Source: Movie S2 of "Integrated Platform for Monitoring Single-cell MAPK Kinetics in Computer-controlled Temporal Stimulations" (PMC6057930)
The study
The authors combine a genetically encoded FRET biosensor for ERK activity with a pump-driven microfluidic chamber, so that growth factor or inhibitor can be delivered to living HEK293 cells in defined time patterns while single cells are followed.

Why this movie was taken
It is the sustained-stimulation experiment, with 25 ng/ml EGF in starvation medium (0.2% FBS). The cells stably express EKAR2G1, which reports ERK activity in the cytosol. Each frame is a pseudo-coloured ratio image (FRET channel divided by donor channel); no colour scale is printed, but warmer colours presumably mean a higher ratio. Left: whole field through a 20x air objective, with three boxed cells numbered 1 to 3. Right: the same three cells enlarged. The printed clock runs from 00:00 to 64:00, read as min:s, apparently in 2 min steps. The frames shown do not mark when EGF enters. Scale bars 20 µm.

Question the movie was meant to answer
Does the ERK biosensor ratio change in cells given sustained EGF, when, and how do individual cells compare with one another?

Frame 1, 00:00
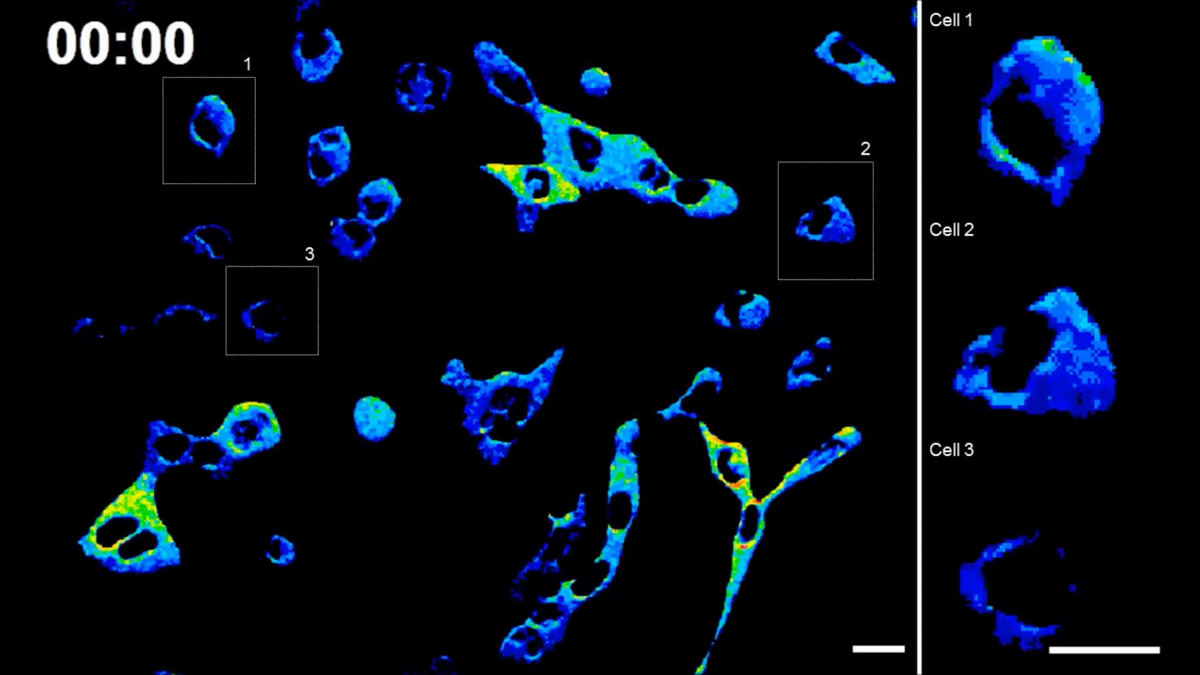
These HEK293 cells carry a cytosolic sensor that competes for ERK's attention like any other substrate. From other work, EGF binding activates its receptor, which recruits Grb2 and SOS to load Ras with GTP, and Raf, MEK and ERK then fire in sequence. Active ERK docks on EKAR2G1 and phosphorylates its substrate peptide; a built-in WW domain grips the phosphopeptide, reorienting the two fluorophores and changing FRET (PMC4670727). Phosphatases reverse this, so the ratio tracks the balance between ERK and its opponents. The test is whether ERK, once EGF arrives, stays on or falls back, through receptor internalisation, negative feedback on the cascade, or loss of the ligand.

At the clock's start most cells sit at a low ratio, as expected with little serum to drive Ras. The dark central holes are mostly nuclei, which the sensor does not enter. Cells 1 and 2 are low with slightly raised patches, and cell 3 is lowest, showing only a thin broken rim, perhaps because weak pixels fall below the display cutoff. The population is not uniform: several clustered or elongated cells already read higher. They may have residual ERK activity, from contact, spreading or autocrine ligand, but uncalibrated ratios could also differ with sensor expression or background, so each cell is best judged against its own baseline.

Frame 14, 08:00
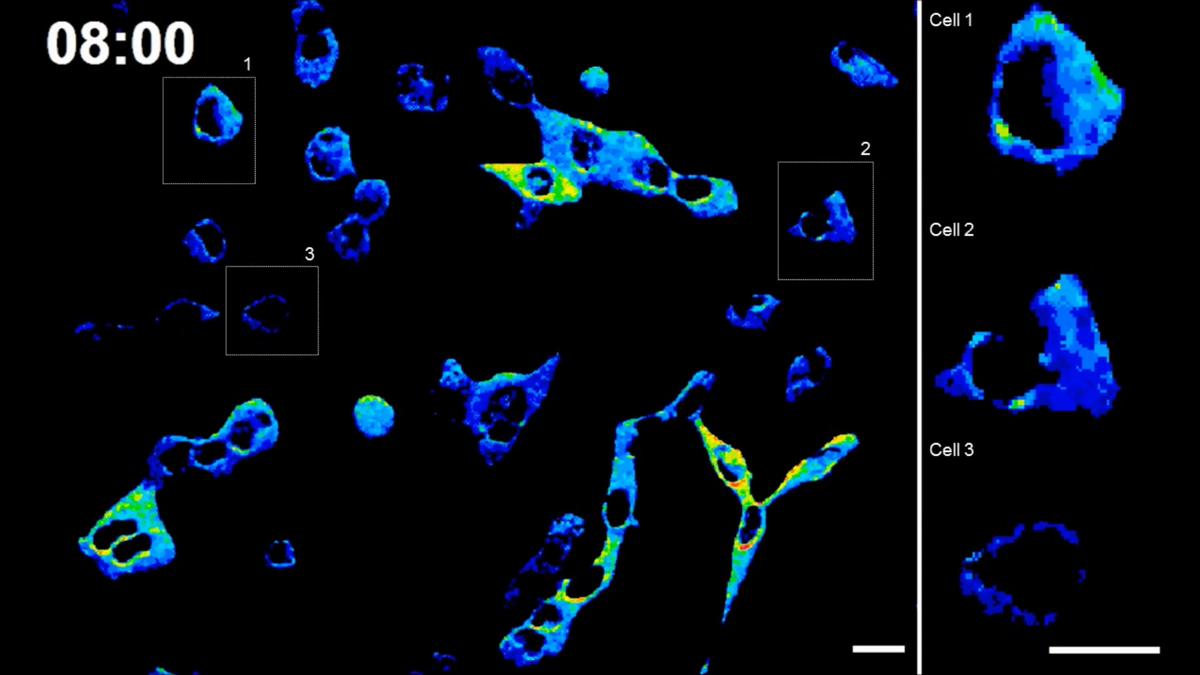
ERK activity stays near each cell's own baseline over these eight minutes, with no coordinated rise across the population. Cell 1 dips and then recovers to slightly above its starting ratio, cell 2 gains only a few raised pixels along its thin rim, and cell 3 remains a faint broken outline. These shifts are no larger than the fluctuation between time points. Cells that began high mostly remain high, so the initial differences are persistent cell properties rather than passing noise.

In other work, saturating EGF usually drives ERK up within about five minutes, so the ligand has probably not reached these cells yet and this is likely a pre-stimulus baseline. A slow response remains possible.

The cells are nonetheless mechanically active: the long process of one elongated cell progressively shortens, and cell 2 changes outline, probably through ordinary actomyosin and adhesion turnover, since neither coincides with a clear ratio change.

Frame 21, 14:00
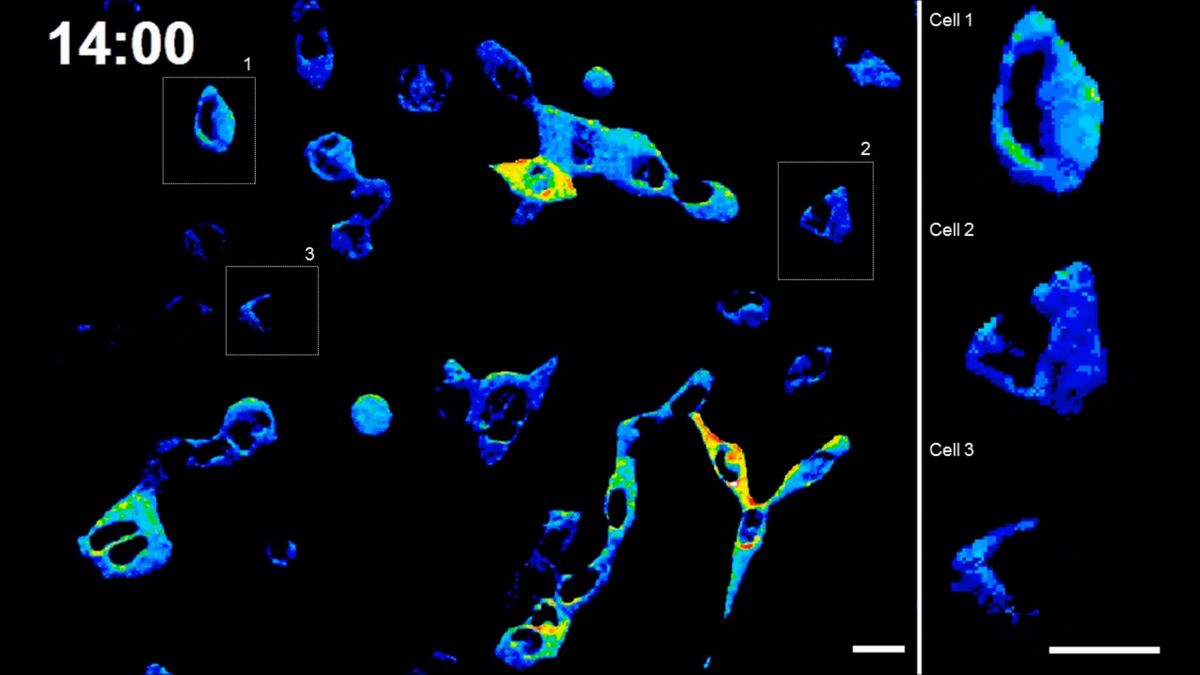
ERK activity still does not rise together across the population. Instead, a few cells that already had high ratios drift apart. The compact cell under the central cluster climbs steadily from 08:00 to 14:00 as it draws in its pointed process, and one arm of the branched group also rises, while the arm touching it falls. EGF arriving throughout the chamber should push most cells the same way, so this looks more like cell-autonomous fluctuation. Sporadic ERK pulses are known in other epithelial cells, but shape changes or focus could also shift an uncalibrated ratio.

Cell 1 narrows and elongates around its nucleus with little net change in ratio. Cell 2 stays low while its outline remodels. Cell 3 now shows only one side of its rim, slightly raised, and its faint neighbours have nearly vanished. Their sensor signal has probably slipped below the display cutoff, so this is weak evidence about ERK. A pre-stimulus baseline remains the likeliest reading.

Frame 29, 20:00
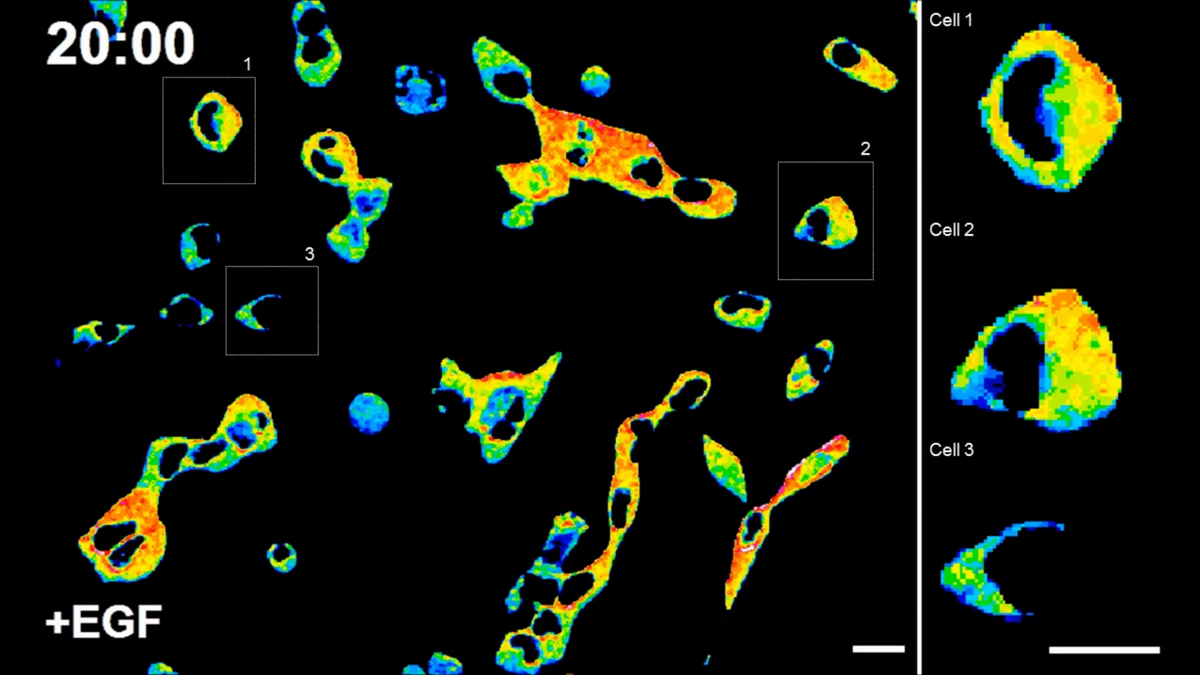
ERK switches on across most of the field between 18:00 and 20:00, as the frame becomes marked +EGF; the earlier frames are thus confirmed as baseline. Within one sampling step, EGF receptors have probably driven the Ras-Raf-MEK relay far enough for ERK to outpace phosphatases on the sensor.

Cells 1 and 2 jump from low, still baseline-like ratios at 18:00 to strong ones, while cell 3 rises less. Its faint neighbours and cell 2's broken rim fill in, supporting the display-cutoff explanation. The joined cells of the central cluster and the two still-joined arms of the branched group reach the highest ratios, but largely because they started higher: their gain, about five display steps, is close to that of cells 1 and 2. EGF therefore seems to add a similar increment to cells with different starting points, as expected if the dose drives most cells' receptors strongly.

An isolated rounded cell barely changes and a smaller one beside the cluster rises only weakly, which argues against a uniform optical shift. They may be mitotic or poorly attached, with weakened signalling. The compact cell under the cluster makes no jump and only continues its earlier climb as it rounds and its nuclear void fills. Its neighbours read higher, so the display ceiling does not explain this. One arm of the branched group instead falls as it detaches from its partners and its nuclear void disappears, so shape or focus could contribute there.

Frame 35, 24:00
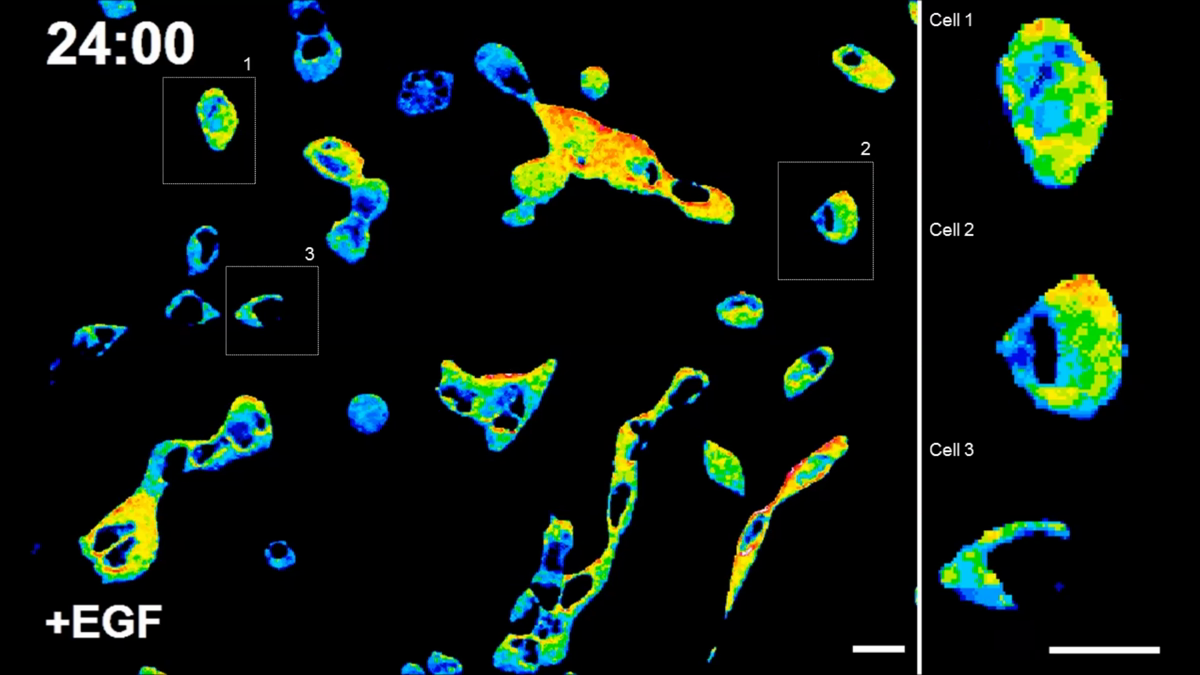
ERK signalling is already declining from its 20:00 level, and the sharp fall at 22:00 with partial recovery at 24:00 is probably not all signalling. The isolated rounded cell, which had barely answered EGF, drops well below its own pre-EGF ratio at 22:00 and returns almost to it at 24:00. The detached arm of the branched group and the compact cell under the cluster dip too. A focus or flow disturbance during EGF delivery therefore probably makes 22:00 read too low; 20:00 is less suspect, since the rounded cell hardly moved then. In the paper's companion movie, where the EGF mark stays on, responding cells are still close to their peak two minutes after onset.

Setting 22:00 aside, a typical responder keeps about 70% of its rise at 24:00. Cells 1 and 2 settle between baseline and their 20:00 values, while cell 3 stands at about its 20:00 level. Phosphatases, and feedback from ERK onto SOS and Raf, could trim the peak on this timescale.

Cells still differ: the joined central cells stay strongly raised, a neighbouring cell stays low, and the small rounded cell beside the cluster keeps gaining to its highest ratio at 24:00, perhaps a late responder. Cell 1 contracts as its nuclear void fills, so cytosol over or under the nucleus, or a focus change, may affect its ratio.

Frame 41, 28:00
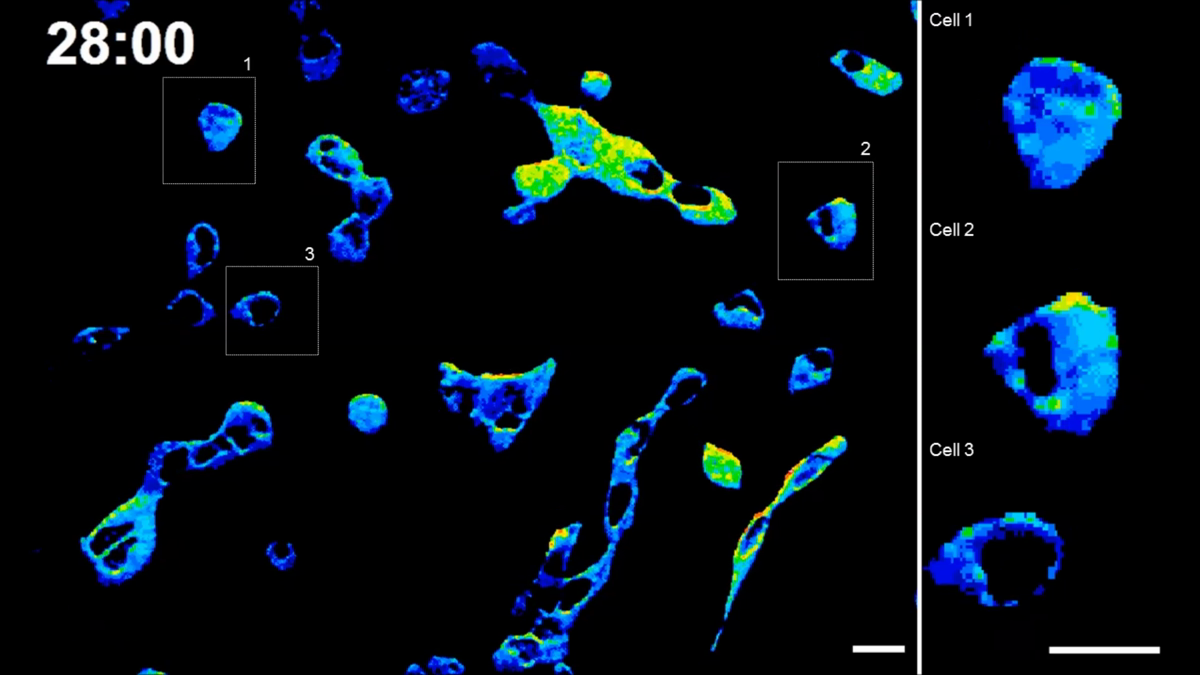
ERK signalling loses ground across most of the field, stepping down at 26:00 and again at 28:00. A typical responder keeps about 45% of its rise at 26:00 and 20% at 28:00. Cell 1 is back within its pre-EGF range, cell 2 still holds roughly a third of its gain, cell 3 dims, and the joined central cells drop but remain clearly above their own baseline. Phosphatases are probably winning as receptor input to Ras weakens.

The +EGF mark disappears at 28:00. In the paper's companion movie the mark stays on, and typical cells there keep about 75% and 60% at the same clock times, with much wider differences between cells. The faster, more uniform decline here therefore suggests that EGF was given briefly, despite the sustained label. In PC-12 cells, brief EGF pulses likewise give rapid, homogeneous desensitisation whereas sustained EGF gives heterogeneous responses (PMC4670727). The fall began while the mark was still shown, so feedback or receptor internalisation may also contribute, or the mark may not match ligand arrival and loss exactly.

The detached arm of the branched group holds its level and the isolated rounded cell rises slightly, which argues against a purely uniform optical shift. The compact cell under the cluster falls somewhat. Cell 3's rim closes while its ratio falls, so rim completeness is not a readout of ERK. High upper edges on several cells could reflect channel misalignment rather than polarised ERK.

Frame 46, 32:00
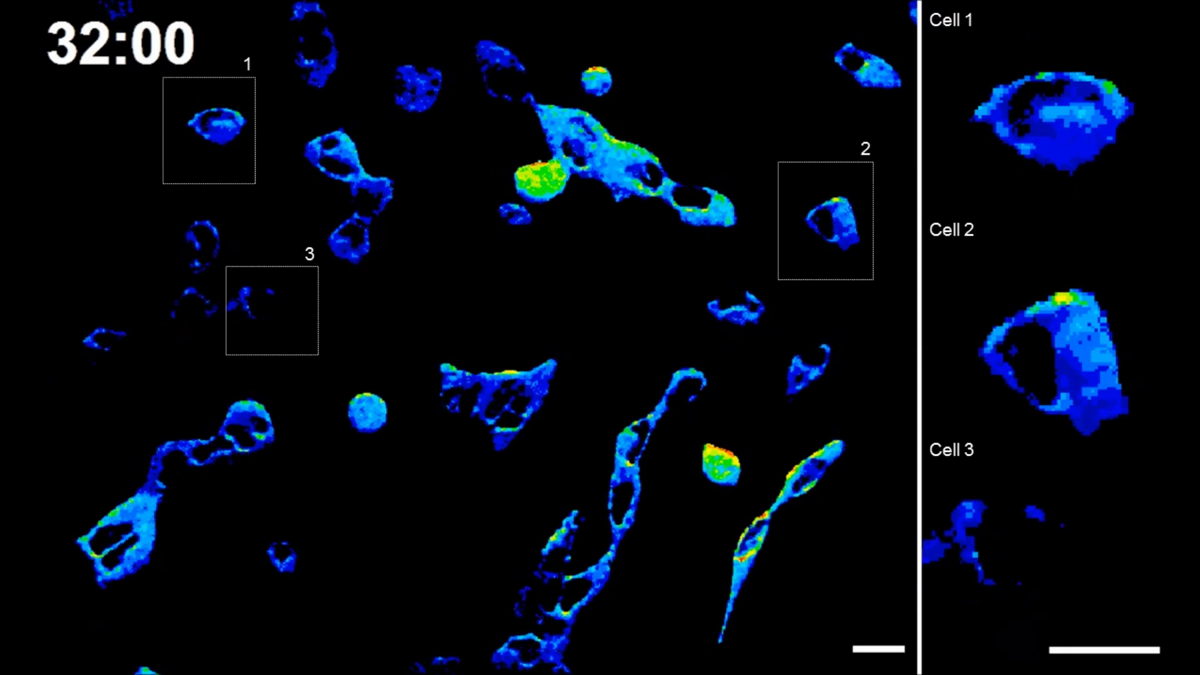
ERK signalling runs down to about its pre-EGF level by 32:00 in a typical responding cell. The joined central cells, which reached one of the highest peaks, drop in two more steps, at 30:00 and 32:00, to a moderate ratio that matches their own baseline, so what looks like a higher retained level is where they began. An elongated cell near cell 2 falls about equally in both steps. Cells 1 and 2 slip further, and cell 3 fades to fragments, probably back below the display cutoff. Phosphatases are probably stripping the sensor faster than ERK rephosphorylates it, and most cells do this in near unison.

With the EGF mark gone, loss of receptor input is the simplest cause, though feedback and receptor internalisation would act in the same direction.

Three rounded or compact cells barely change: the one attached to the cluster, the isolated round one and the detached arm of the branched group. This argues against uniform bleaching. The detached arm read higher before EGF than now, so the sensor is not at its ceiling there; its ratio may reflect cell thickness or background rather than sustained ERK. That arm is also rounding up from the spindle shape it had when it let go.

Cell 1 spreads sideways as its nuclear void reopens, so geometry may contribute to its drop.

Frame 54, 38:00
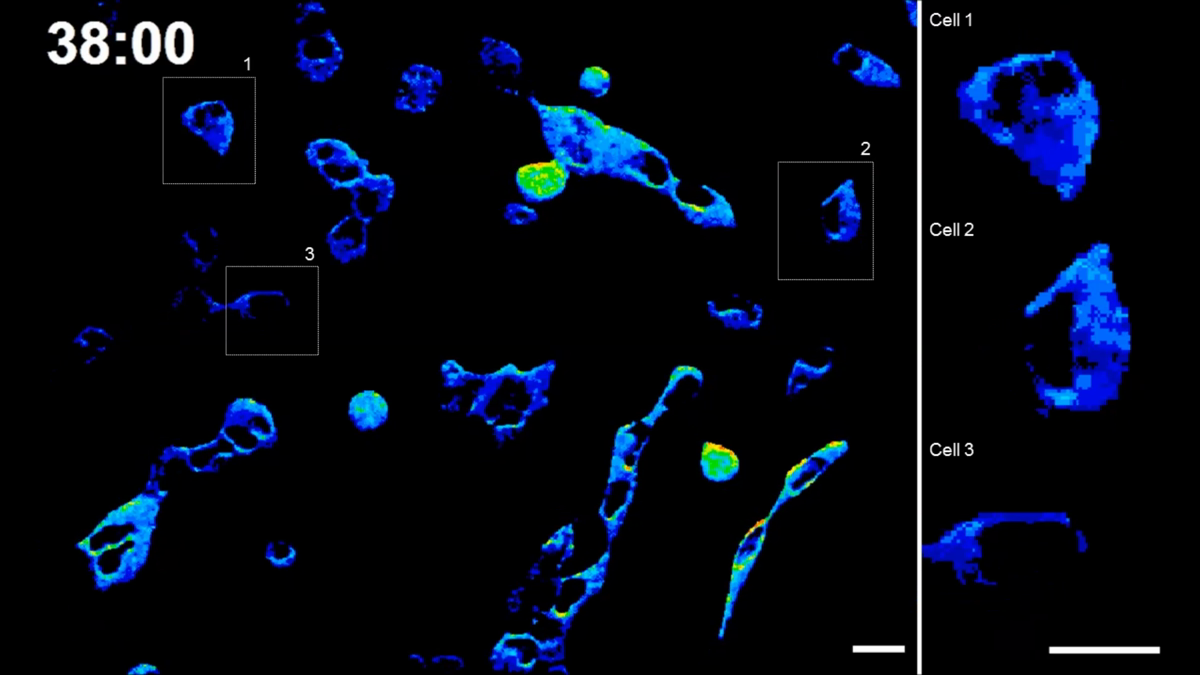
ERK activity settles onto a low plateau: the decline that was still under way at 32:00 has run out. Cells 1 and 2 lose their last raised patches mainly by 34:00, then stay low with only small fluctuations. The elongated cell near cell 2 also slips to its own baseline. The joined central cells ease slightly below theirs, as do some other cells, although slow bleaching or thinning could produce so small a shift.

Kinase and phosphatase action on the sensor have probably come back into balance near the pre-EGF level. Loss of ligand is the readiest explanation: in the companion movie, where EGF stays marked, a substantial fraction of cells remain above baseline at this clock time. Feedback and receptor internalisation may have hastened the return. Cells differ mostly in the level they settle at, much as they did before stimulation.

The detached arm of the branched group has become nearly circular without a matching ratio change, so it has probably given up most of its adhesion independently of ERK.

Cell 3 regains a thin rim while its ratio stays low, so sensor is still present there and its earlier fading was not cell loss. Cell 1 becomes triangular and cell 2's thin perinuclear cytoplasm breaks up, without a matching ERK change.

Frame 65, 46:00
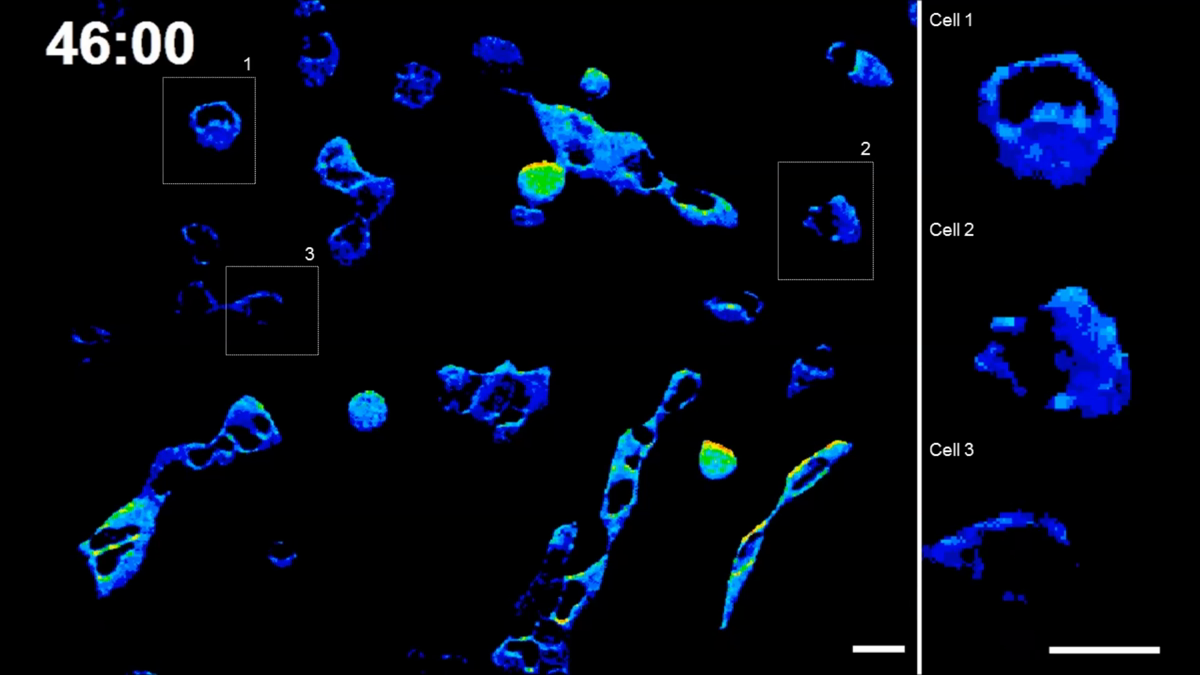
ERK activity holds at the low plateau: neither a renewed rise nor a further fall spreads through the population. Cells 1 and 2 only flicker around their low ratios, with a small raised patch at one end of cell 2 at 44:00 that is gone by 46:00, and cell 3 stays faint. The joined central cells remain moderate. The sensor is therefore probably at a steady state in which phosphatases match the remaining ERK activity. In the companion movie with EGF still marked, some cells show a modest second rise around these times; its absence here fits ligand that is no longer present better than adaptation to ligand that is.

Cells keep remodelling without a matching ERK change. Cell 1 rounds up from its triangular shape as its cytoplasm gathers on one side of a wider nuclear void, while cell 2 shortens and its thin perinuclear rim fragments.

The high rounded cell on the cluster now concentrates its highest ratio along its upper edge, as the rounded, detached branched arm does. In the paper's MEK-inhibitor recording, U0126 lowers the ratio of the cell body but leaves high upper rims on the same side. This makes channel misalignment far likelier than polarised ERK.

